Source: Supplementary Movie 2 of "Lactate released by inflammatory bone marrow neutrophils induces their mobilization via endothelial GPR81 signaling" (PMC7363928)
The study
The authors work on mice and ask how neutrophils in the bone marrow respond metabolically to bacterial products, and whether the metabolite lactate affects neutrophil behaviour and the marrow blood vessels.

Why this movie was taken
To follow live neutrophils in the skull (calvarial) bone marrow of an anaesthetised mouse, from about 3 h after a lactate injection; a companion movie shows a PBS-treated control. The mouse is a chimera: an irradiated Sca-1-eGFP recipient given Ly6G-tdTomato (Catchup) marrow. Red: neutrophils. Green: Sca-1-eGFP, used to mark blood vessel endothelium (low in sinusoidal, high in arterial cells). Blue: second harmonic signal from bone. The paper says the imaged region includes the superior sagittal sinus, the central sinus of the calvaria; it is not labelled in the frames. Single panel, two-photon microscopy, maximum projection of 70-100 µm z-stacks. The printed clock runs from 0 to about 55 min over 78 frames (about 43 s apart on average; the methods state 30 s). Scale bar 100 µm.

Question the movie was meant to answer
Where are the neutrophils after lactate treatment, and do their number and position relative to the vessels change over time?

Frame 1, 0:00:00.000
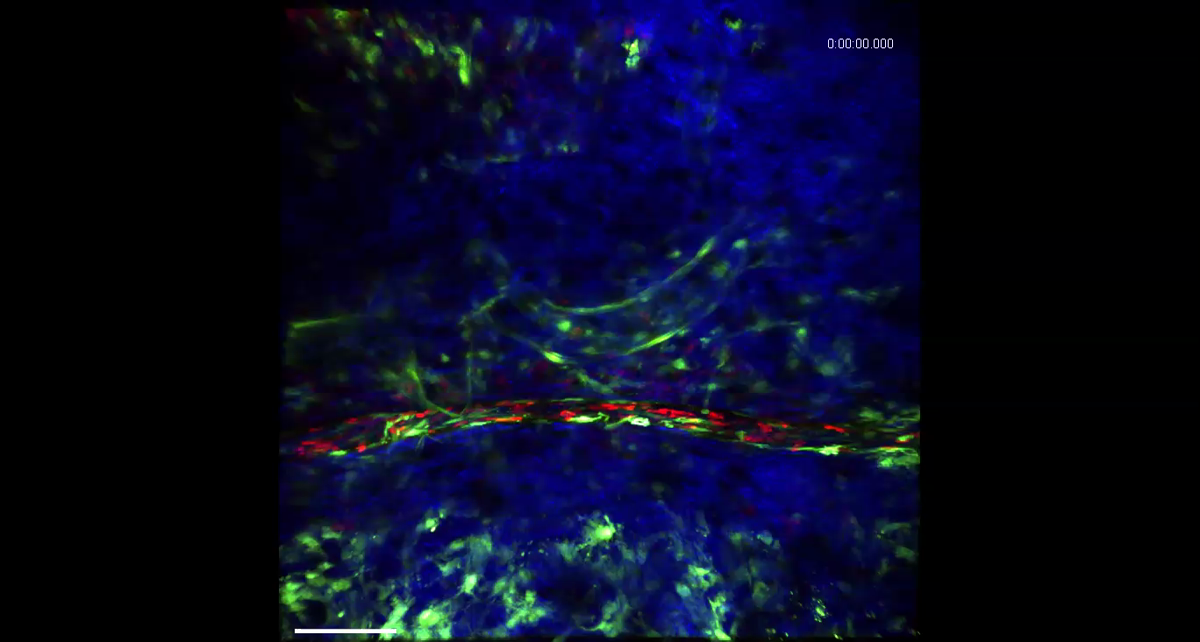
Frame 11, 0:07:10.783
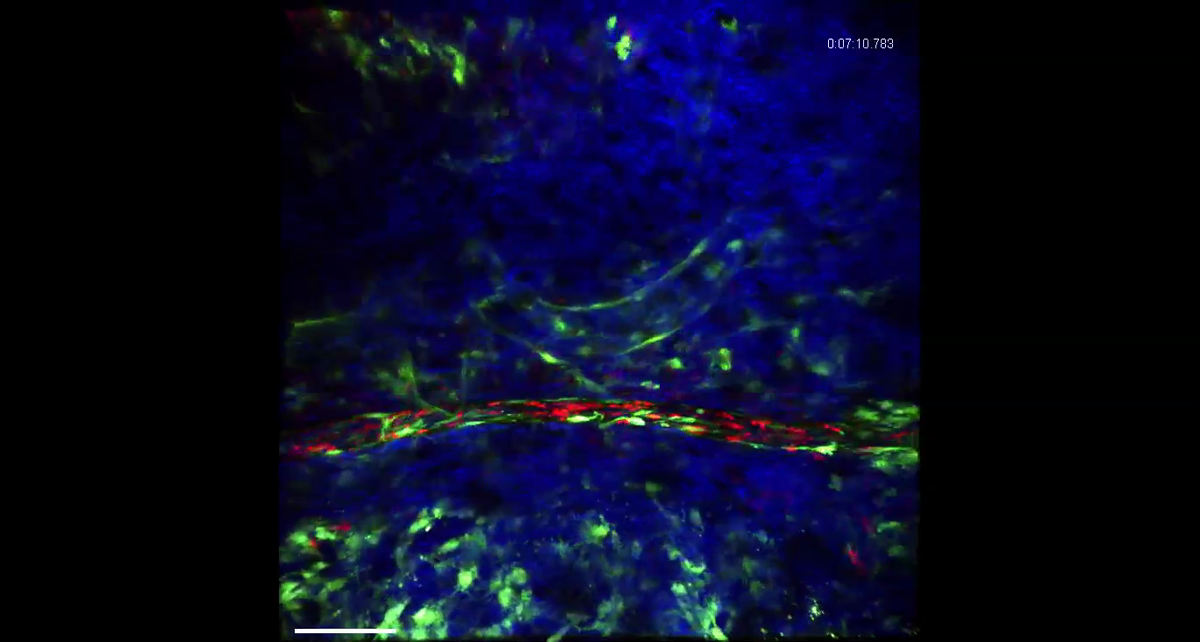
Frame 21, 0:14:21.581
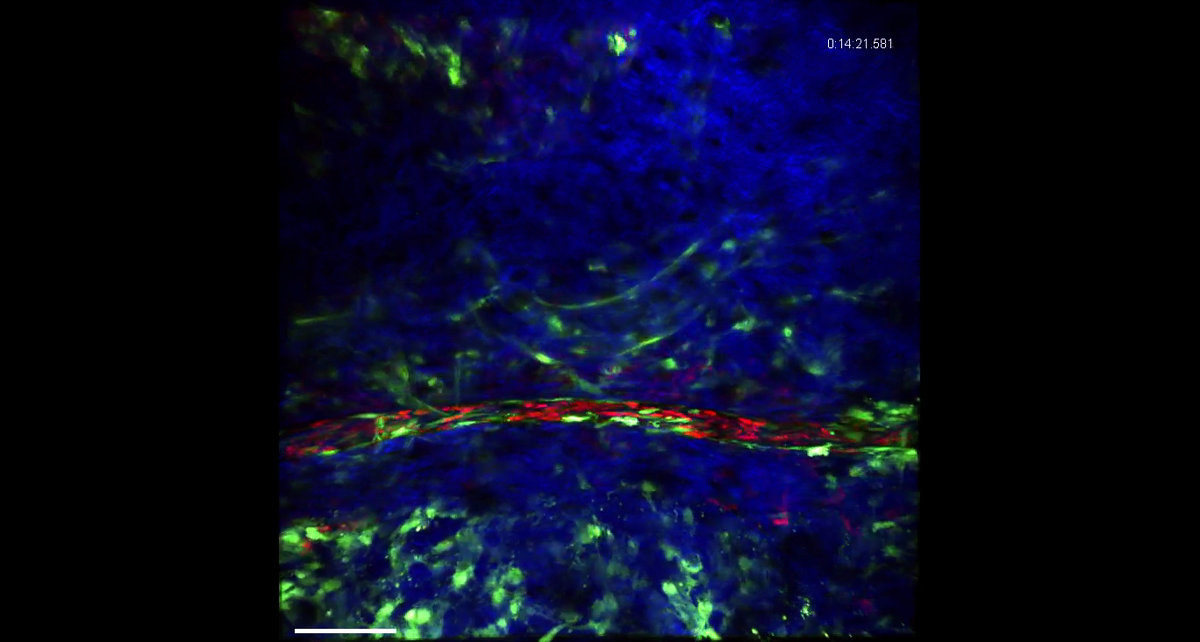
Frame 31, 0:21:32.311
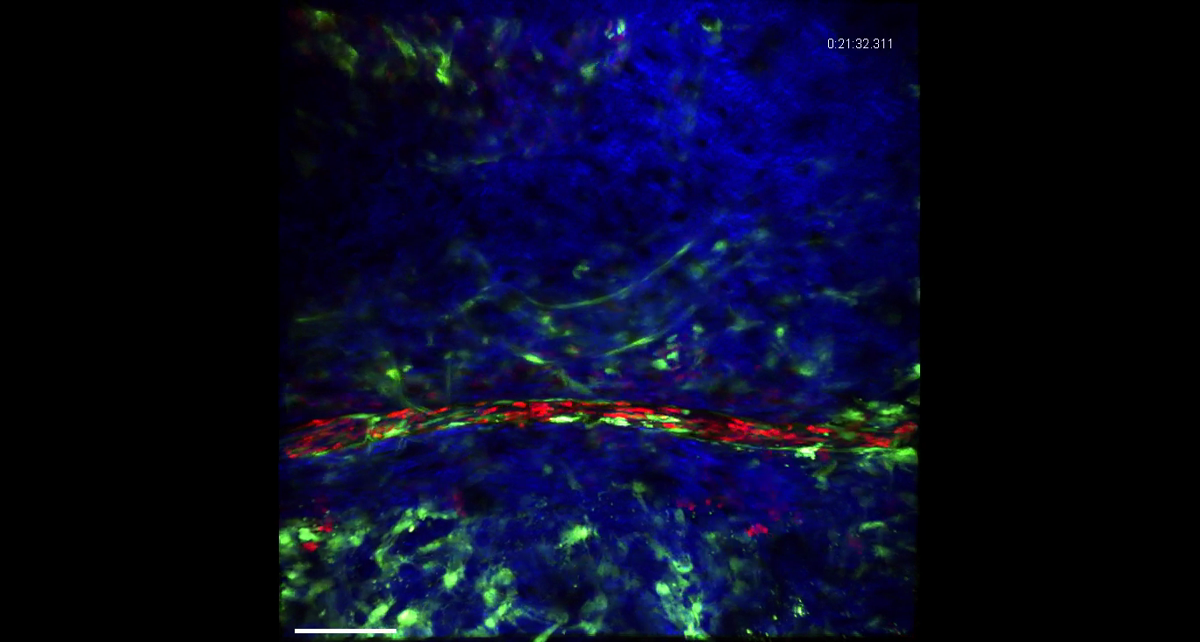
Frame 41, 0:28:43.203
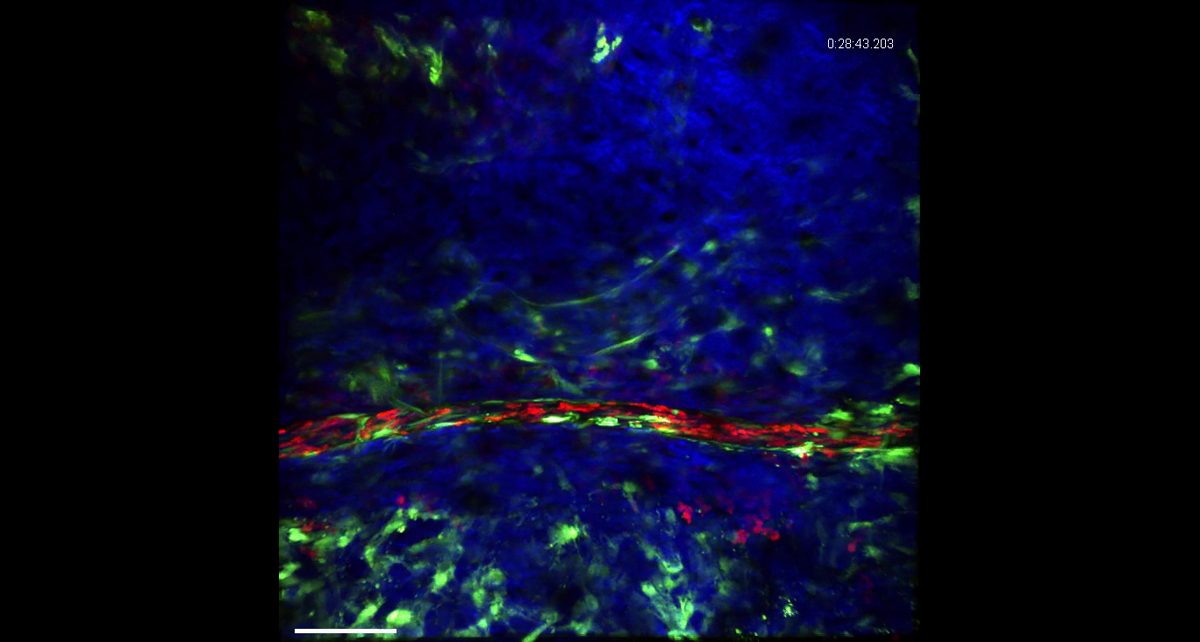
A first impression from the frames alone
Marrow starts almost free of visible neutrophils beside a loaded channel, then fills within the hour. Seen: at time zero the marrow beyond the bone shows very few Ly6G-tdTomato cells while the channel is crowded; by 55 min the marrow holds many. Known: marrow normally stores many mature neutrophils. Inference: lactate may have emptied this pocket before imaging, with refilling recorded here, so the response could be a transient pulse. Poor donor engraftment at this site or a depth shift are alternatives, since the bone signal also brightens.

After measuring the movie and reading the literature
Neutrophils crawl into tissue beside a loaded vessel
In one lactate-treated mouse, an area beside a neutrophil-packed skull vessel goes from almost no visible neutrophils to dozens, many of them crawling, within an hour; this is most likely real arrival, but its cause is untested and nothing shows that the area is marrow that lactate had emptied.

What could not be tested comes first: there is no image before lactate, no z-stack, no second lactate movie and no matched control site. The cause of what follows is therefore inferred.

Marrow normally stores neutrophils, and this movie was shown to document their loading into a skull vessel after lactate. The first reader noticed that the area beyond the vessel begins nearly empty and then fills. That is seen. After correcting 45 um of sideways drift, objects rise from 0 to 15 in the lower-right and from 0 to 13 in the lower-middle; spots beyond the channel rise from 7 to 67. The channel itself gains about 2.5-fold in red area.

A depth shift is unlikely to be the main cause but is not excluded. Of 75 tracks, 34 wander more than 15 um, though 16 stay put. Bright green and median bone signal in the pocket are flat, and its landmarks settle before most cells arrive. Against this, mean green and blue in the lower-right rise modestly, and the upper-left dims in green by 30% while upper bone brightens, suggesting some tilt. That also weakens the upper-left pocket, which does not fill, as a control. I put real arrival at about 85%.

The reader's interpretation, emptying followed by refilling, is untested. Blood counts are still rising between 2 and 4 h and the sinus is still loading, so a finished pulse is not indicated. Tissue identity is also open: the authors label both sides of the sinus as marrow, while the ragged Sca-1-bright cells without clear sinusoids could be periosteal or sutural; sharpness did not decide.

My leading account, at about 40%, is inflammatory recruitment: the scalp was cut, and lactate raises blood neutrophils and CXCL1. The one PBS movie speaks against surgery alone, with 44 spots at the start and 45 at the end, but its site is unmatched and was not empty. Its sinus does load slightly, so loading itself is not exclusive to lactate. Passage of deep or lateral marrow cells is the next rival. Early cells appear 50-140 um from the vessel; no cell was traced across its wall, and the slight outward drift is partly a sampling bias.

The paper plots only neutrophils inside the sinus and its still crops away most of the filling area. The filling is unreported, but neutrophil return to marrow and rapid tissue recruitment are known. The deciding test is the same site before lactate and from 0 to 6 h, in both treatments, with z-stacks and a blood tracer.

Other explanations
1. Marrow neutrophils redistributing through the field from deeper or lateral marrow, about 25%. For: early cells appear on the right and mid-pocket, mostly 50-140 um from the channel, and the field is cut at right and bottom. Against: tracks do not head to the vessel; mean change +3.2 +/- 0.8 um away (42 of 121 move out by over 5 um, 15 in, 64 neither). Excluding positions within 25 um of the channel biases this outward; starts at 60-100 um give +5.2 +/- 1.1, at 100-200 um +0.9 +/- 1.3.
2. Refilling of marrow emptied by lactate (the reader's inference), about 15%. For: marrow neutrophils per femur are lower at 4 h (Supp. Fig. 2c); neutrophils can return to marrow. Against: no earlier image; blood count and sinus load are still rising, which does not look like a finished pulse; static lactate marrow at 4 h still holds many red cells.
3. Axial shift, tilt or swelling as the main cause, about 15%. For: upper-left green falls 30%, upper blue rises, channel and lower-right mean green rise, and 16 of 75 tracks are stationary. Against: flat bright-green and median-blue values in the pocket, individual crawling, and landmark correlation that settles before most red appears.
4. Other, including sparse donor engraftment, about 5%. Engraftment could explain an empty start but not arrivals.
Bleed-through as main cause is rejected: green-unmixed red gives the same rise.

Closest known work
Nearest: PMC7363928 (source, opened by keyword): same movie, reports the sinus loading. Left as new: the unreported accumulation beside the sinus, in one mouse.
PMC3625565 (opened): calvarial granulocytes speed up and cluster within 30-90 min of systemic LPS; same skull setting and timescale, different trigger, with infused stromal cells.
PMC6767022 (opened, review): aged or injury-experienced neutrophils return to marrow; different trigger, not lactate.
PMC7683517 (opened, review): marrow neutrophil speeds up to 5 um/min when mobilised, and 7.8 +/- 2.5 um/min toward dermal damage; my upper-bound 5.5 um/min does not separate these.
PMC5343427 (opened): says repeated scalp surgery can inflame the calvaria and waits a week before imaging; shows no such filling.
PMC3804935 (neutrophil homing to marrow): tried, not in the open collection.

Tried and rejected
Raw red channel: green bleeds into it; replaced by a ratio mask and R-0.62G.
Frame-fixed counts: superseded by drift-corrected counts, because new tissue enters at the right.
Blue registration of the lower area: disagrees with green late on; cause not resolved (weak texture, compression, or layers moving differently).
Sharpness as a depth cue: does not settle depth.
Spill from the channel wall: not supported, as early cells are mostly 50-140 um away.
Outward drift as evidence for exit from the vessel: not used, as the sampling border biases it.
Swarm centre: judged by eye only.
Literature: searches on lactate-driven marrow refilling and calvarial periosteal neutrophil recruitment gave no match.

